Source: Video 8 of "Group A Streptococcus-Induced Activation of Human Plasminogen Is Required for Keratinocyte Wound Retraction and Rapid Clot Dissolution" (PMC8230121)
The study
The authors scratch layers of HaCaT human keratinocytes with a 27 g needle, add Group A Streptococcus and/or human plasminogen, and film the wound live. They ask what activation of plasminogen to the protease plasmin does at a wound. The bacterial strain, AP53R+S-, binds plasminogen through its surface protein PAM and activates it with secreted streptokinase (SK).

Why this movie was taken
It tests the role of SK. The cells received the isogenic mutant AP53R+S-/ΔSK, which lacks SK, at 5 bacteria per cell, plus 7 µg/ml plasminogen. Single panel, greyscale transmitted light (the paper mentions DIC), 20x objective, no fluorescent marker. The cell-free scratch runs from top to bottom between two cell layers. Images were taken every 10 min for 10 h at 37°C. Scale bar 100 µm. A clock is printed at top left; the first usable frame reads 10 min and the last reads 0 min, so the file may loop: follow the printed clock.

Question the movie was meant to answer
With bacteria lacking SK and plasminogen present, do the wound edges change position over the recording, and if so how and when?

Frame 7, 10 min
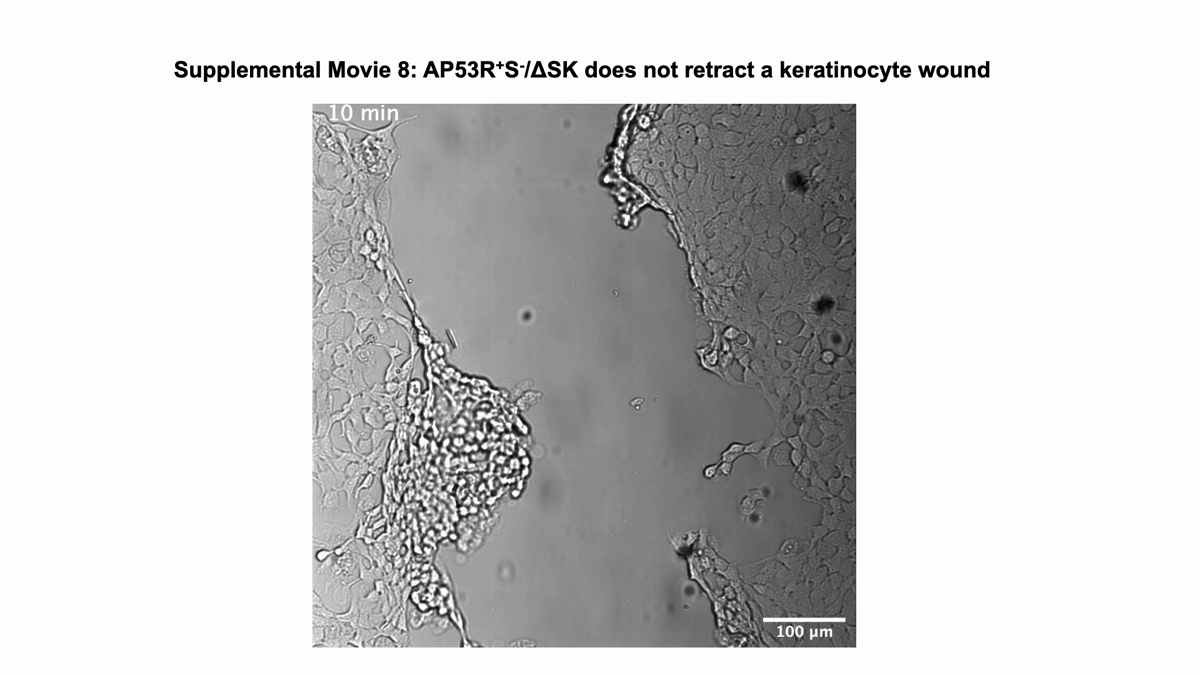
Two sheets of HaCaT keratinocytes face each other across a fresh scratch. Keratinocytes grip the underlying matrix through integrins and hold one another through cadherin junctions and desmosomes, so a sheet carries tension that its adhesions must resist. At a wound, edge cells normally extend lamellipodia and pull followers forward; if adhesion fails, the same tension can draw the edge back.

Plasmin could tip that balance by digesting matrix proteins such as fibronectin and laminin. Here the bacteria should still hold plasminogen through PAM, but without SK they cannot activate it themselves. Any plasmin would have to come from host activators, such as the urokinase keratinocytes are known to make. The movie therefore asks whether bound but largely unactivated plasminogen leaves the edges in place.

At 10 min the sheets are still attached: behind the right margin the cells are flat, polygonal and tightly packed. The gap is roughly 250–300 µm across over much of its length. The needle's damage probably explains the ragged margins: a heap of rounded cells on the left edge, a folded rim high on the right, and a short strand of cells reaching into the gap. Streptococci cannot be confidently identified at this magnification. One frame cannot show movement, so this is the baseline.

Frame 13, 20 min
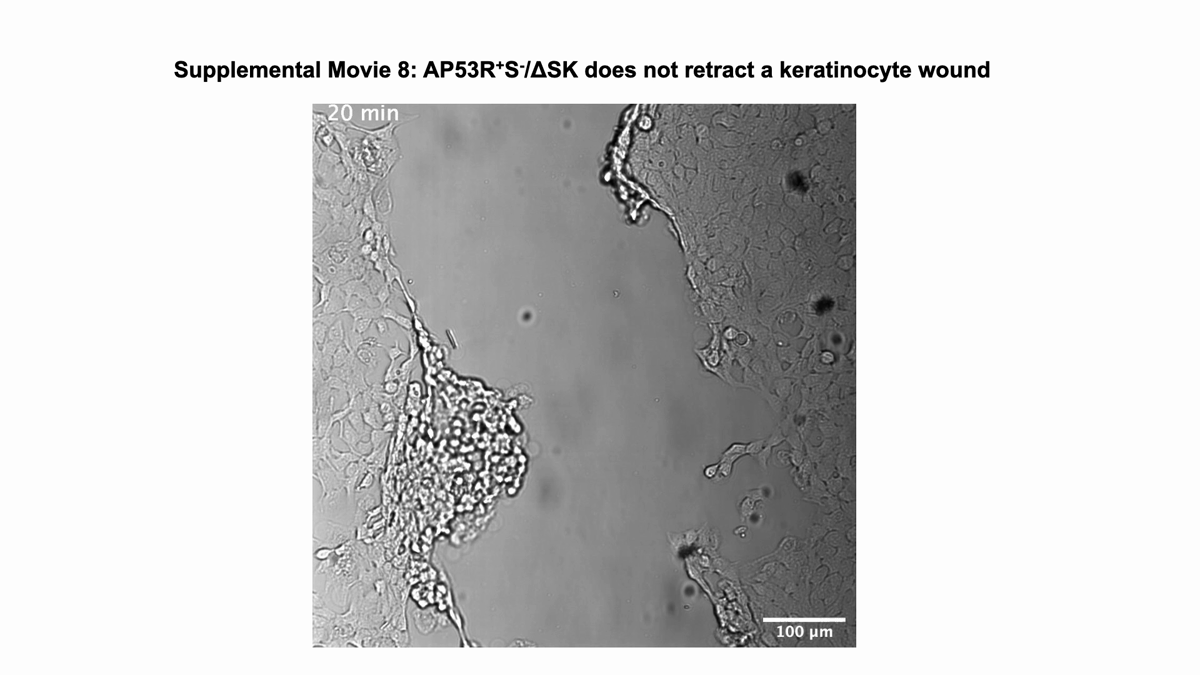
The two main keratinocyte sheets hold their ground over these 10 min, while tissue the needle loosened is already contracting. Neither sheet's margin clearly advances or draws back, and the flat cells behind stay spread and joined, so adhesion to the matrix still balances the sheet's tension. That is what we would expect if PAM-bound plasminogen stays largely unactivated without SK, but it is weak evidence this early, since even an active protease might need longer to loosen the cells.

The heap on the left margin has begun to tighten. Its lower flank pulls in by roughly 10–20 µm as its rounded cells shift against one another, while its most prominent bulge hardly moves. Actomyosin contraction acting through cell–cell junctions on poorly anchored cells would probably do this. The loose tip of the folded right rim also changes shape. Cells in the short strand look smoother and less beaded, perhaps because they are starting to respread, though a small focus change could contribute. A loose cell or fragment in the gap has moved on, most likely drifting, so its loss does not indicate detachment of the sheet.

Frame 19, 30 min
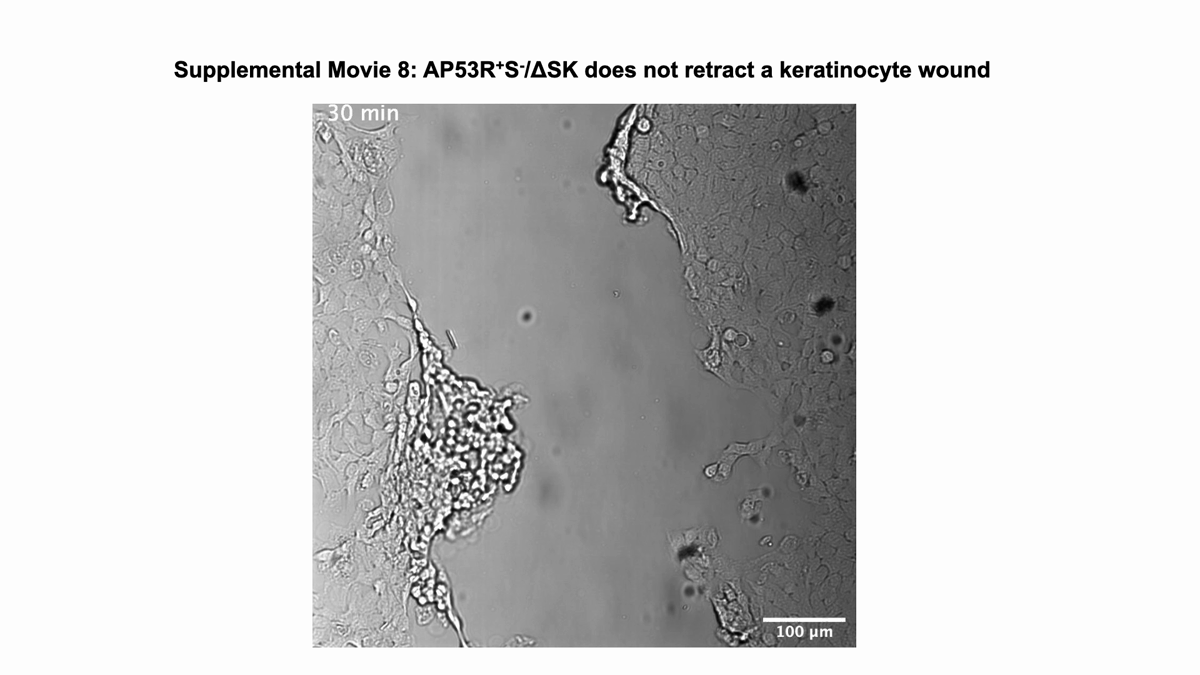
A narrow flap of keratinocytes on the lower right margin has drawn back a few tens of micrometres. At 20 min it stretched up into the gap; now its cells are bunched into a shorter, compact cluster nearer its base, with a faint patch of cells or debris left near the former tip. The tip probably lost its hold and actomyosin tension pulled the flap in. Needle damage could leave such a poorly anchored piece. Plasmin made by host activators cannot be excluded, but the release is confined to this flap.

The heap on the left margin is also tightening slightly: its outer rim draws inward and its rounded cells rearrange into cords, consistent with cells pulling on one another through their junctions. Its attachment to the sheet stays put.

Elsewhere both sheets hold position, with flat, joined cells behind them, so adhesion still resists tension along most of the wound, and no closure has begun.

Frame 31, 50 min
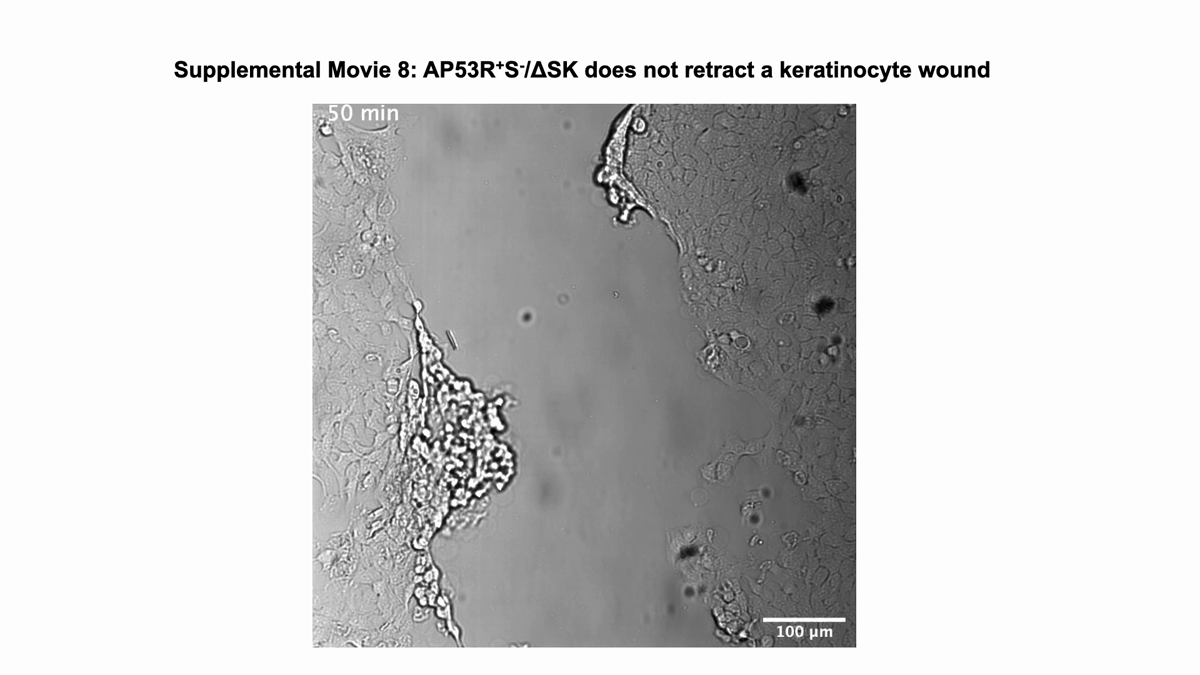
The keratinocytes left loose by the needle are sorting into two behaviours: some regain their grip, while others pull in on each other. In the short strand on the right margin, the beaded, refractile cells have flattened into a broader, fainter group, most clearly at the free end. This supports the earlier guess of respreading, probably through new integrin adhesions and actin-driven protrusion. That matrix can evidently still support attachment.

The heap on the left margin keeps compacting slowly. Its gap-facing rim has drawn back roughly 10 µm over 20 min, and its cells remain rounded and closely packed, as expected if actomyosin contraction acts through cell–cell junctions with little grip beneath. Its connections to the sheet persist. The retracted flap on the lower right stays near its base, so its recoil was brief.

The right sheet may be making its first move: its upper margin, both along the folded rim and farther below it, creeps roughly 3–8 µm into the gap, which is close to the limit of what can be resolved. The left sheet holds place, and both remain flat and joined. Any plasmin made by host activators has not visibly weakened their anchorage by 50 min, although slower loss remains possible.

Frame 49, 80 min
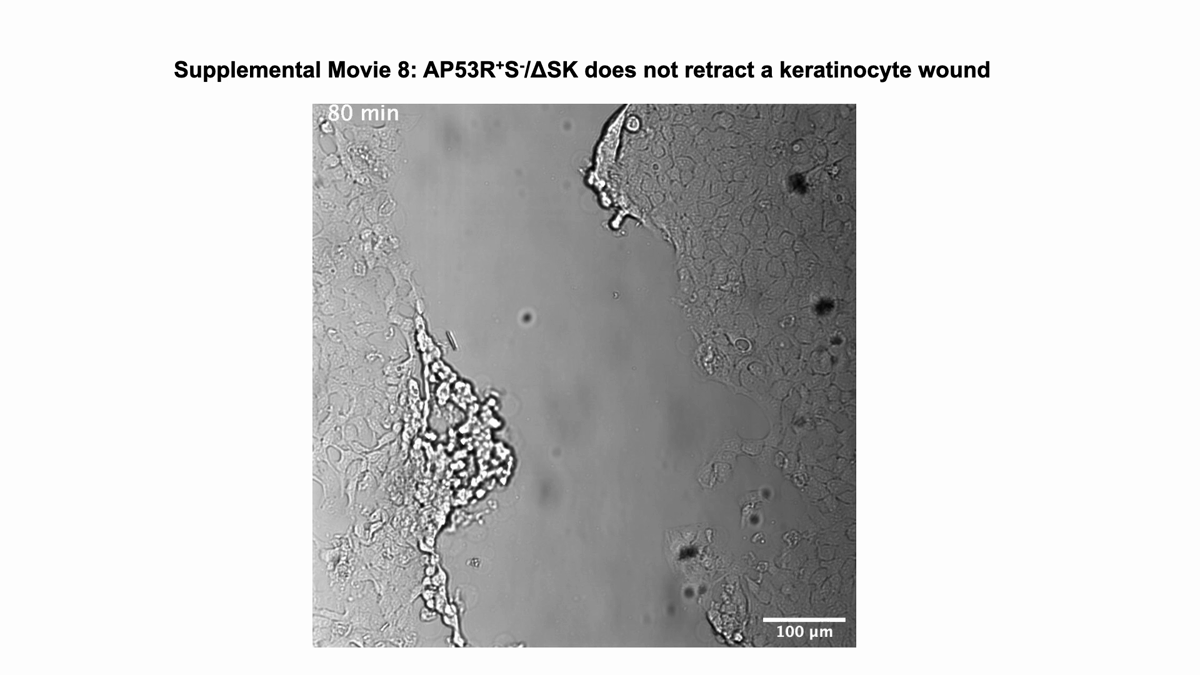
The keratinocytes in the left-hand heap are now reorganizing from within. The rounded cells have parted into cords around an opening that appears by 60 min and widens by 80 min, showing flatter material beneath. Contraction along cell–cell junctions would probably gather loosely anchored cells into strands like this. The heap's gap-facing bulge barely moves over this interval, so the earlier inward compaction has slowed and tension is now mostly rearranging the interior. At its upper tip, a rounded cell flattens and blends into its neighbours, another sign of respreading.

On the right, the folded rim and the sheet margin just below it have shifted gradually into the gap by roughly 10 µm. Cells may be starting to protrude there, although the fold could simply be relaxing. Cells along this margin also look flatter.

Neither main sheet retracts. Over 80 min the keratinocytes keep their matrix grip and may be beginning to advance locally, so there is still no sign of plasmin-driven loss of anchorage.

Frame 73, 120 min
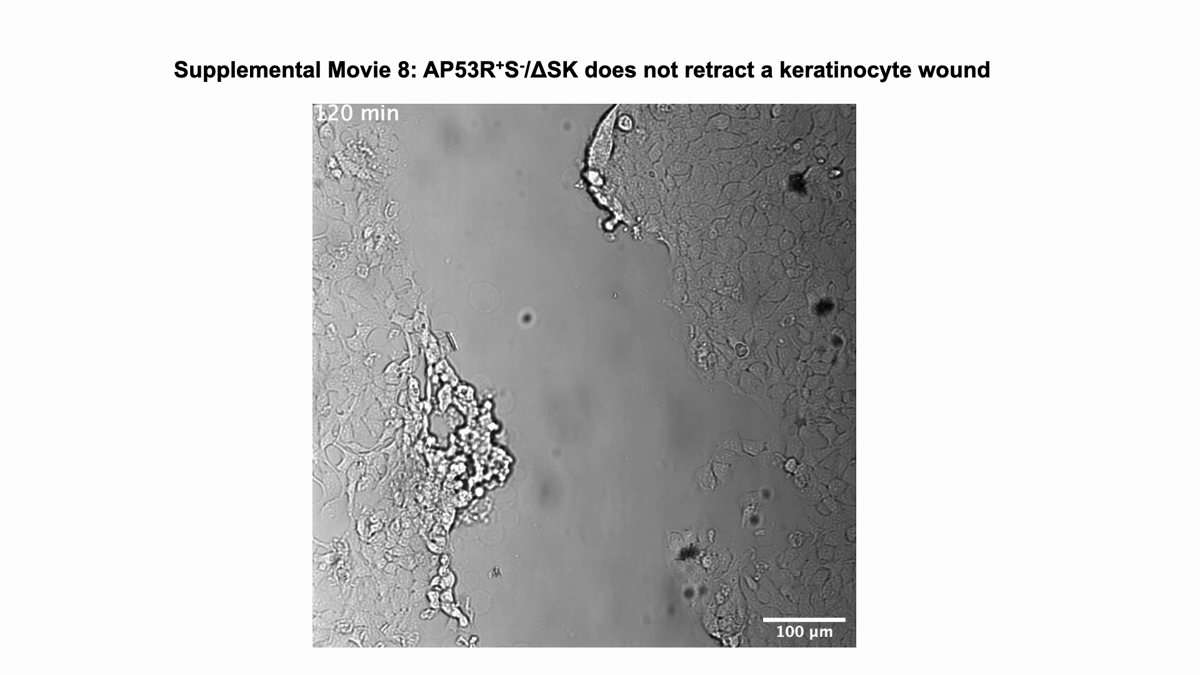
The right-hand keratinocyte sheet is now moving slowly into the wound. Below the folded rim its margin has advanced roughly 10–15 µm over 40 min, carrying forward the gain first suspected by 80 min. The unfolded margin farther down shares this gradual advance, so crawling now seems more likely than relaxation of the fold alone. Lamellipodia cannot be resolved here, but edge cells are probably protruding and making new integrin contacts while junctions keep their followers attached.

In the left-hand heap, the upper cells lose their rounded shape and merge with the sheet as respreading continues. The bulge and the opening behind it change little, so internal rearrangement has slowed. The lower left strand has become less beaded and has broken near its far end. Faint, thin-walled spheres beside the heap are probably membrane blebs from damaged cells.

The left sheet stays essentially in place. By 2 h, neither sheet shows plasmin-like loss of anchorage.

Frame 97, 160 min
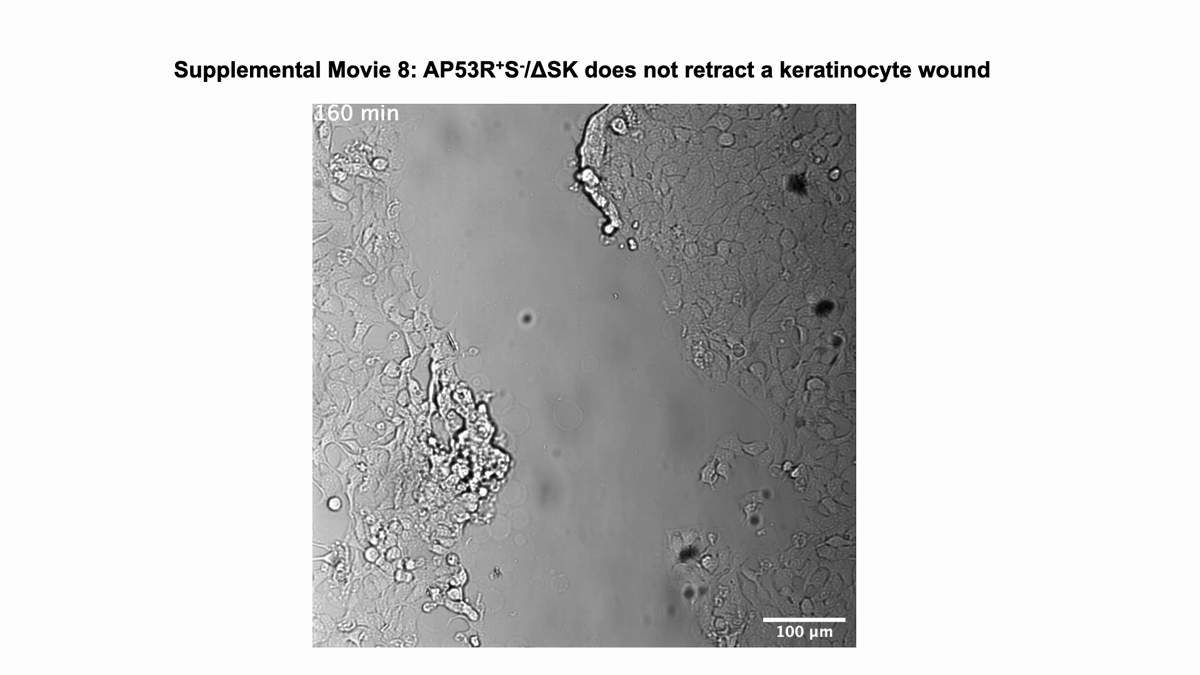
Some keratinocytes are now rounding up within the left sheet, below the heap, while the wound margins go on advancing. Single bright, rounded cells appear by 130 min, and by 160 min they form a loose cluster that breaks up the flat layer there. One or two could be dividing, but so many close together more likely reflects local weakening of adhesion, from delayed needle injury, bacterial toxins or some host-activated plasmin. Unlike the heap, this tissue was largely flat at 120 min. Cell outlines also stand out more in both sheets, perhaps from mild contraction, though a focus change could contribute.

This rounding is not retraction. The right margin below the fold gains roughly another 5–10 µm over 40 min, and the fold's loose lower tip settles forward with it, so edge cells there keep crawling or spreading. The left margin above the heap stays in place, but below the heap flat cells extend roughly 15 µm into the gap near the broken strand. Near the heap's upper end, a small cell or protrusion reaches into the gap by 140 min and persists. The heap's central opening narrows while a slit above it widens, so its cords are still rearranging without shifting its bulge.

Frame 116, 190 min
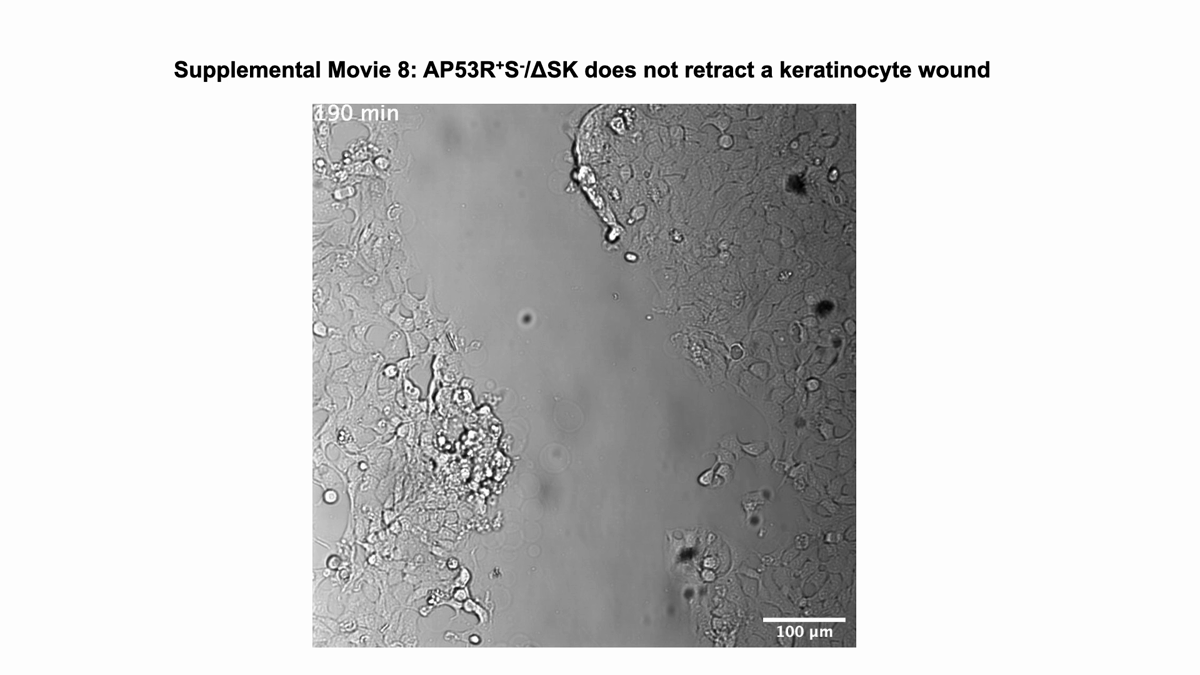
The keratinocytes that rounded up below the left heap are mostly flattening again. The loose cluster seen at 160 min thins out by 180 min, and by 190 min joined, spread cells occupy most of that patch. This reversal weakens the earlier idea of local adhesion failure: the cells can still grip the matrix, so the rounding was probably temporary, perhaps including some divisions.

Division is now likely higher in the left sheet, where a cell stays round through 180 min and becomes a paired body with a clear dividing line by 190 min, as in cytokinesis.

Within the heap, the cords draw together and their cells close most of the central opening, while the slit above remains open. The refractile bulge stays put, but flat cells spread outward under its lower side. On the right, the margin well below the folded rim moves roughly another 10 µm into the gap over 30 min, about as fast as before, and the fold edges forward by a few micrometres. Just past 3 h the right sheet is therefore still advancing, with no plasmin-like retraction on either side.

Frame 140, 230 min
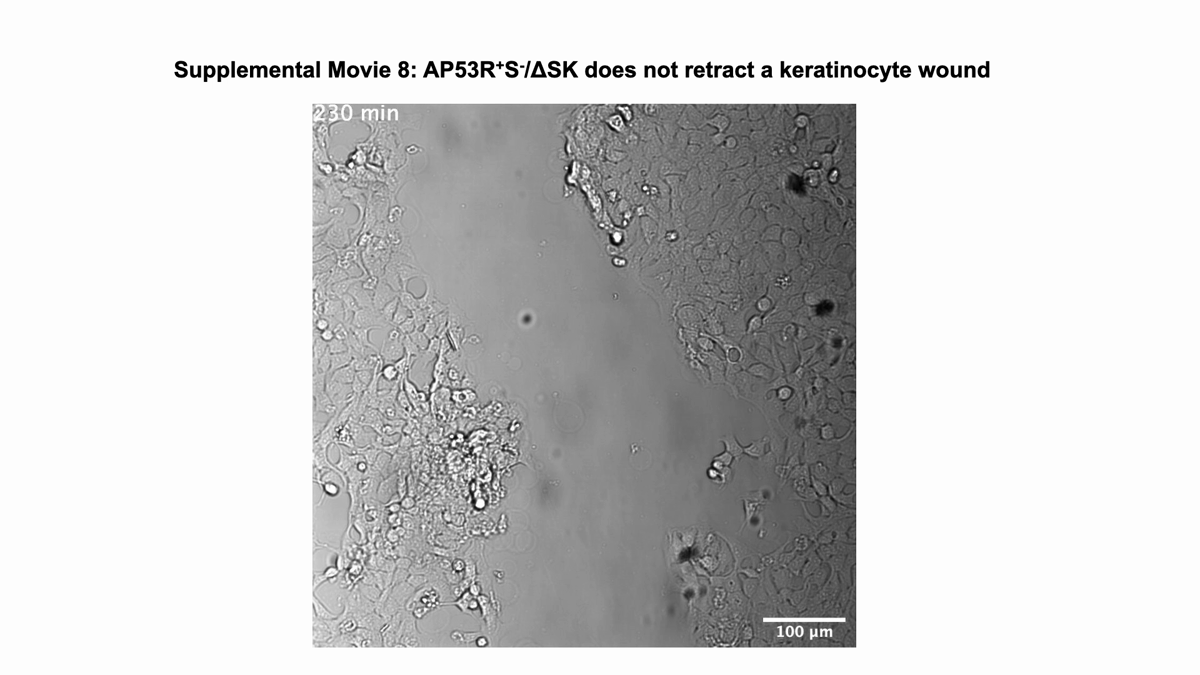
The keratinocytes on both sides are now gaining ground. On the right, the margin below the folded rim moves faster than before, roughly 30 µm in 40 min, as thin, faint cell edges fill the corner beneath the fold; the fold itself widens toward the gap by about 10 µm and looks less tightly rolled. Rim cells there are probably spreading over bare matrix, because cells about 100 µm behind them shift only a few micrometres.

The heap's gap-facing rim, after compacting and stalling, moves roughly 10 µm into the wound. Flatter, granular cells with fine projections replace some of its rounded border, while the most refractile cells gather into a smaller core. Outer cells have probably found matrix to grip, as the core keeps contracting or is carried along. The left margin just above the heap gains roughly 15 µm in the same interval.

Cells still lose their spread shape locally. Deep in the lower left sheet, a new granular, rounded cluster forms by 210 min and persists, so the recovery noted at 190 min was not general. In the right-hand strand, a cell rounds by 200 min and becomes lobed by 230 min, through either division or blebbing. Neither change leads to edge retraction.

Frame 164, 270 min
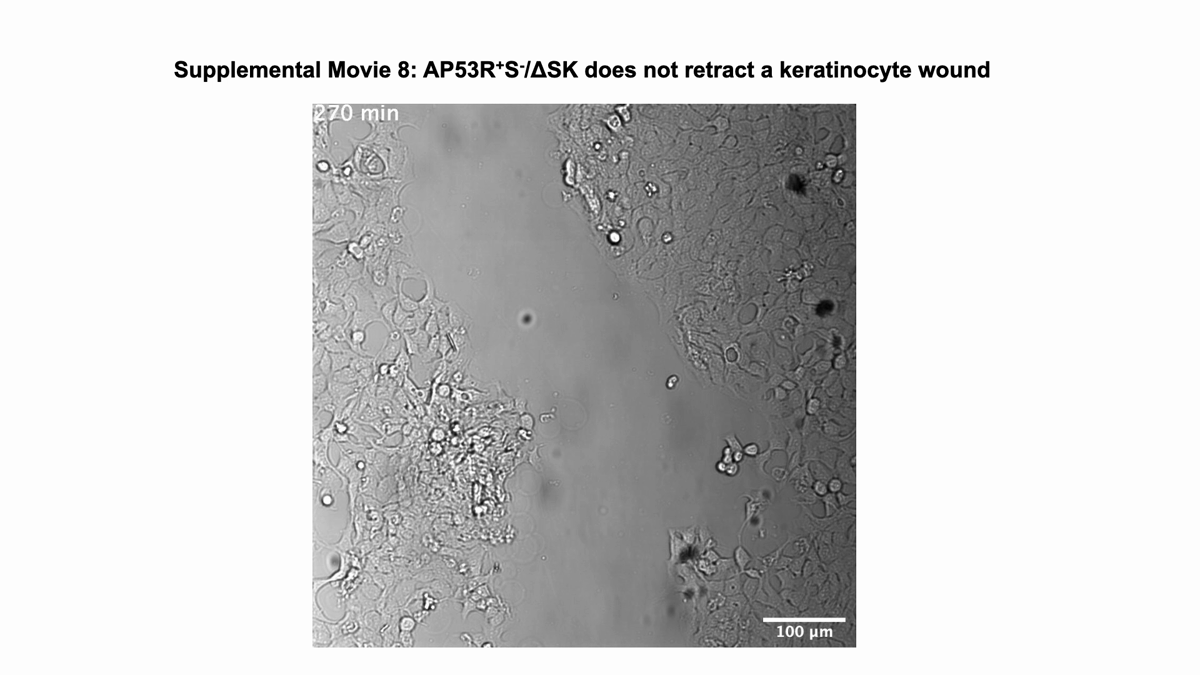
The keratinocytes at the left heap's rim are still moving into the wound, extending the gain seen at 230 min. The bulge advances roughly another 15 µm by 270 min, and from 250 min a cell with fine, spiky projections holds its leading point. Rim cells are probably protruding and gripping bare matrix. The refractile cords behind them loosen, though several cells there remain round. The rounded cells below the heap and in the lower left strand largely flatten into the sheet, another recovery of spreading. The right margin below the fold gains a further 10 µm or so.

Behind these edges the sheets begin to open. Smooth, rounded gaps stand out in the left sheet above the heap, and in the right sheet a new hole appears by 260 min and enlarges by 270 min. Tension is probably pulling neighbouring cells apart there, or advancing edges are stretching them.

On the right, a rounded cell below the folded rim comes free by 250 min and travels about 150 µm along the margin in 30 min. That is too fast for crawling keratinocytes, so it is probably drifting or rolling, and no sheet follows it. The right-hand strand now ends in several small, round cells, consistent with division but also with loss of spreading. Two equal round cells side by side deep in the right sheet suggest division. Neither main margin retracts by 4.5 h.

